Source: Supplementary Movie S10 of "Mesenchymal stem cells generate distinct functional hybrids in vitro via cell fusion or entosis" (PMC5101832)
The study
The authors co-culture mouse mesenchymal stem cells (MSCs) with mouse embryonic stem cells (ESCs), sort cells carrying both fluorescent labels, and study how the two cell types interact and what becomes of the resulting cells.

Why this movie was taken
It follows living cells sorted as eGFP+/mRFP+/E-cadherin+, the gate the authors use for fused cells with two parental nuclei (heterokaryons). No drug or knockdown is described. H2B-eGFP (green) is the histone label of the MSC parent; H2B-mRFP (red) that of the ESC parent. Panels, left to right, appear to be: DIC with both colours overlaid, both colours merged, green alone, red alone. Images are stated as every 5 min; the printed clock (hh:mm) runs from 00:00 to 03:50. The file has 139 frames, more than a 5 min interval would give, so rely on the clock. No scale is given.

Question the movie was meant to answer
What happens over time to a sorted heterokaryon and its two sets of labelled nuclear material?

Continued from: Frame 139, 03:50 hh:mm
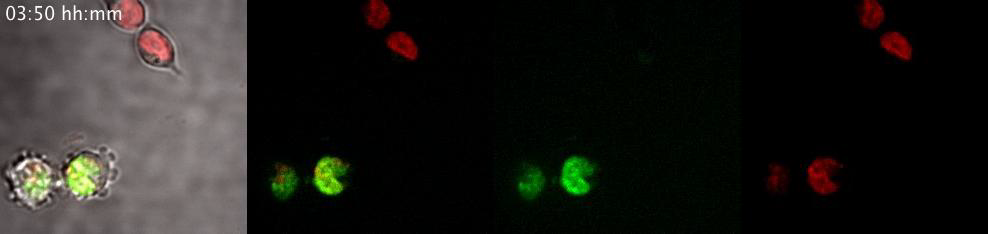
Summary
The sorted cell behaves as an MSC–ESC heterokaryon: two parental nuclei share one cell and probably one cytoplasm, since each also carries some of the other's histone, but their envelopes keep the chromatin apart. From 00:00 to about 02:30, cortical contraction and blebbing repeatedly reshape the cell. Both nuclei bend and turn together around a persistent space, but the H2B-eGFP and H2B-mRFP territories stay distinct. Around 02:35–02:40 the cell becomes a sphere, both chromatin sets condense together, as shared mitotic kinases would explain, and they join into one band. By 03:00 they lie in one plate-like array, probably on a common spindle, with an mRFP-rich piece unaligned. At 03:05 the cell divides, with mRFP-rich pieces lagging. By 03:10 each daughter holds both labels in one apparently continuous nucleus, still graded from an mRFP-rich to an eGFP-rich end. The daughters then respread, squeeze their nuclei and round up; one detaches and later settles again. The attached daughter keeps an mRFP-rich end until about 03:45 and looks mottled only at 03:50; its sister is still graded. An mRFP-labelled neighbour divides separately at 01:45–02:00.

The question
The movie answers partly, with strong support for the main outcome. The two parental chromatin sets remain separate through interphase (00:00, 01:25, 02:30), enter one mitosis together (02:35–03:00) and pass to both daughters (03:05–03:10), where they probably form hybrid nuclei. At 03:15 the farther daughter's nucleus stretches without splitting, and at 03:50 both labels occupy the same notched nucleus. Joint division argues strongly against engulfment or two pressed cells. So does the weak H2B-eGFP in the ESC-derived nucleus: the mRFP-only neighbour shows none, so it is not bleed-through. The movie does not show the fusion itself, nuclear envelopes, spindle or complete chromosome inheritance, and histone exchange and overlap in depth limit how far colocalized labels prove mixed DNA. Abscission and long-term stability remain unknown. This is one cell. Its clock advances once per three images, whereas the companion movie S11, with the same number of images, prints five minutes for each and ends at 11:30; real durations here are therefore probably about three times those printed.

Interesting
1. Parental territories survive mitosis. Chromosomes probably keep their plate positions as the envelope closes. Persistence is fairly certain; the late mottling in one daughter is more likely partly a change of viewing angle than full mixing, because it is abrupt and H2B-mRFP falls as it appears. In the companion movie S11, hybrid daughters stay graded for about ten hours while the labels even out only slowly. Species-identical repeats cannot separate two mouse genomes, so strain-specific DNA probes, or DNA labelled in one parent before fusion, imaged in 3D, would test this.

2. The mRFP-rich pieces lag at division, and small specks carrying both histones appear beside the daughters. ESC-derived chromosomes may attach poorly, perhaps because extra centrosomes distort the spindle, leading to loss or micronuclei, a recognised risk when heterokaryons become synkaryons (PMC7084716). Lagging is likely; its parental bias and fate are uncertain. Centromere, tubulin and lamin markers, followed by karyotyping, would test it.

3. Both nuclei bend around a lasting space and condense together. It may be a centrosome–Golgi centre gathering the nuclei before mitosis, or a vacuole. The space is clear, but its identity is a guess. Live centrosome, Golgi and membrane markers, with dynein inhibition, would distinguish these; a CDK1 activity sensor would test synchrony.

